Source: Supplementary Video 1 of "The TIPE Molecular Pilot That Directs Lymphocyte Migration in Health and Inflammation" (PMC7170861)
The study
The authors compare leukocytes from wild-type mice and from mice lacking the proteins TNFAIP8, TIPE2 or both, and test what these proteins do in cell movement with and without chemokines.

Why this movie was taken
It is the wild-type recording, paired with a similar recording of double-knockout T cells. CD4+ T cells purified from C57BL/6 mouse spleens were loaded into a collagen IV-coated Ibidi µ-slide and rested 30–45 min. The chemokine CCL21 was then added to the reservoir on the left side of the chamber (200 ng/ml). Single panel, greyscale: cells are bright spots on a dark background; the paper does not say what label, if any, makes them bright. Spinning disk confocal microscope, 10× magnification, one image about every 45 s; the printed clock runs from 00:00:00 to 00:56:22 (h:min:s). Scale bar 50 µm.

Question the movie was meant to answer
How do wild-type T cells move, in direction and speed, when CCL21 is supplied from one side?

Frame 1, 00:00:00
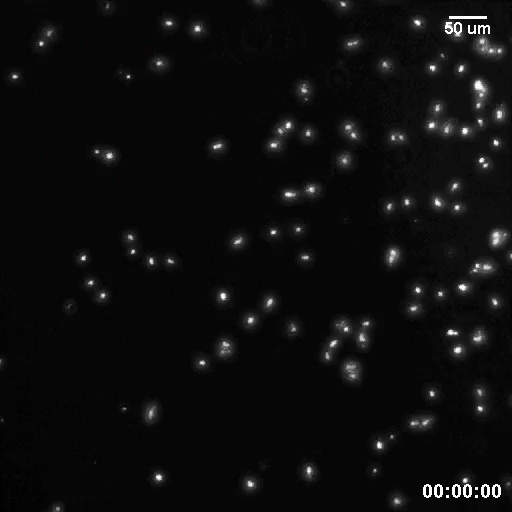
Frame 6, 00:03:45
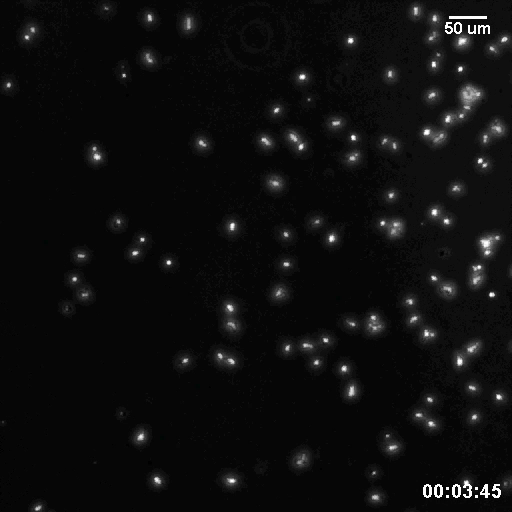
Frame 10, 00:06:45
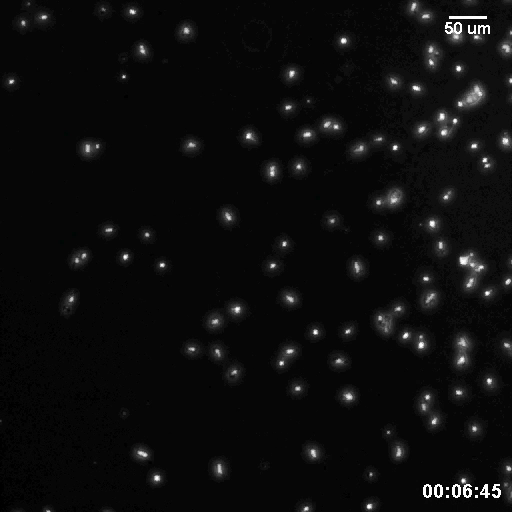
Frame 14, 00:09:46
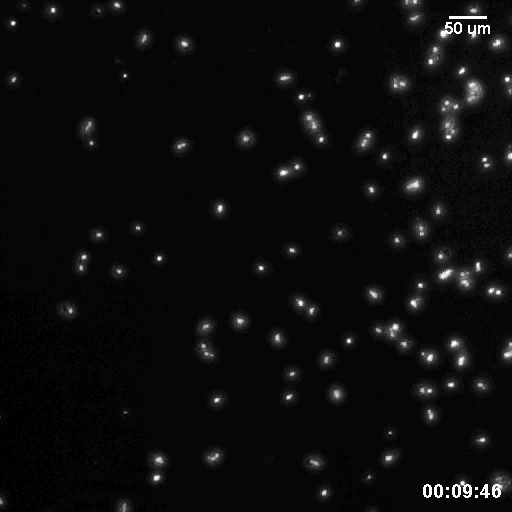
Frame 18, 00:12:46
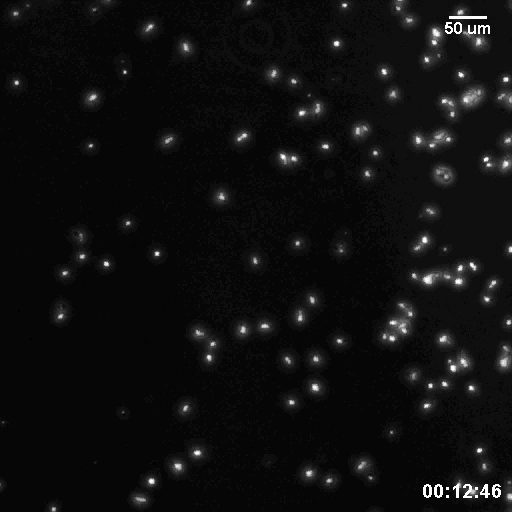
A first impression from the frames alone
A tiny spot glides almost straight toward the reservoir at a rate close to the population's net approach. A very small dim spot appears to move about 70 µm toward the source in 56 min (about 1.2 µm/min), with little sideways movement and no obvious runs or reversals. A second small spot moves similarly straight at about 0.5 µm/min from roughly 00:14. These are rough contact-sheet readings. Such smoothness suits passive transport of debris or poorly attached small cells better than run-and-pause crawling. If so, local flow could equal much of the 1.6 µm/min net approach, more than the one-third estimated earlier. Against a uniform flow, another dim spot on the reservoir side, farther across the gradient, stays nearly fixed during the first 19 min. Attachment or height above the surface could explain that difference. Slow, accurate chemotaxis by a small cell remains possible.

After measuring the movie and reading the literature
Loose specks drift toward the chemical source too
Tiny non-crawling specks in the normal T-cell film jiggle at random while drifting slowly toward the chemical source, at about a third of the cells' own rate of approach, and one neutrophil film hints at stronger drift, but no bead control exists to prove that fluid flow carries them.

In a chemotaxis chamber, a cell that crawls toward the chemokine and a speck carried by fluid can look alike on a contact sheet. The first reader saw a tiny spot gliding toward the CCL21 reservoir and asked whether flow explains much of the T cells' advance. The decisive tests, beads, fixed cells and a reversed reservoir, cannot be run on a movie, so flow stays an inference.

The displacement is real: 67 µm in 56 min, 1.19 µm/min, and 0.45 µm/min for the second spot. The smoothness is not. Full tracking shows a path of 182 µm, pauses of 8-11 min and reversals. By the reader's own criterion that would refute passive transport, but a loose particle near a surface also diffuses. Steady drift plus diffusion at 2 µm²/min reproduces the spot's straightness, sideways range and backward steps; a smooth glide does not. The smallest spots (5 tracks) have no step memory, whereas crawling cells do (about 0 against 0.3). One burst is a little stronger than shuffling predicts (p=0.025). Passive motion is favoured, for a different reason than the one given.

The size of the effect was overstated. The chosen spot is the fastest of nine, eight of which approach; together they drift 0.49±0.09 µm/min, 0.39 without it, and automatic selection gives 0.49-0.56. Cells approach at 1.4-1.65 µm/min. Drift is thus about a third, as estimated earlier. A dim companion beside the spot did not approach, and no object in this movie proves that the stage was still.

The other movies are mixed. In DKO T cells 3-4 specks drift weakly, 0.3 µm/min. In DKO neutrophils 81 speck tracks drift slightly away from the source. In WT neutrophils specks drift toward the source at 2.7 µm/min against the cells' 2.05, while attached objects stay still; one is seen rising past stationary neighbours. That is only about five particles. Subtracting drift removes WT neutrophil directionality and leaves DKO above WT, a sign of overcorrection, since cells grip the floor. T-cell directionality is only reduced, 0.40 to 0.27.

The paper excludes small objects from tracking and, in the passages read, reports no passive control; Fig 1 and Supplementary Fig 1 plot no specks. The chamber's makers warn of bubble- and evaporation-driven flow but expect none otherwise. This is a known hazard in a new case, not new biology.

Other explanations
1) Slow chemotaxis by a small cell: for, net approach, pauses and slightly bursty motion; against, no step memory, Brownian-like statistics, and similar specks moving away from the source in DKO neutrophils. About 17% for A.
2) Stage drift in the WT T movie: against, stuck objects stay still in the other movies, and three large memoryless objects here go +0.09, +0.09 and +0.25 µm/min, the wrong sign; but three others go -0.82, -0.92 and -2.37, and none is proven stuck. About 5%.
3) Push or tow by crawling cells: against, no larger cell within 18 µm in tracked frames, 31-106 µm in sampled ones; for, brief contact at frame 73, which the tracker missed. About 3% as main cause.
4) Chance wandering: A is 4.5 random-walk SE from zero, B 1.7; rejected for A (picked as an extreme) and for the pooled set, not for B alone.
5) Diffusiophoresis in a solute mismatch: cannot be separated from bulk flow here; counted under 'passive'.

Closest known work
Nearest: PMC3118187 (opened by passages), the µ-Slide Chemotaxis paper. Same: says air bubbles expand and shrink and induce flow through the observation area, and plugs prevent evaporation flow. Differs: states that without applied pressure no convection or flow appears; the passages returned give no tracer drift next to leukocytes. What is left as new: a measured drift of loose specks beside the cells in these particular movies.
PMC7231302 (opened by passages): flow-free Jurkat chamber; general warnings on flow and pressure imbalance. 
PMC3001854 (opened by passages): Insall chamber; gap called too small for flow, evaporation warning.
PMC13192318, PMC9933534 (abstracts in search only): diffusiophoresis of particles, not leukocyte assays.

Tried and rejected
Smooth gliding (simulation). Cell pushing as main cause. Stage drift in the other movies; not fully excluded in the WT T movie. Common fluctuating flow from A-B and A-A2 correlation: none found. Frame-to-frame coupling of A to the population: r=0.05. 'A2 refutes any common drift': too strong, since pooled heterogeneity is p=0.085. The first automatic small-object class (area <45 px) mixed in crawlers, so autocorrelation was added as a criterion. A2's later track hopped to neighbouring cells with the loose tracker and was redone. '8 of 8 specks' in WT neutrophils: withdrawn as a particle count, since (206,231)->(197,201)->(207,166)->(227,67) and (418,430)->(445,388)->(507,297) read as two particles, and one further track has memory 0.42.

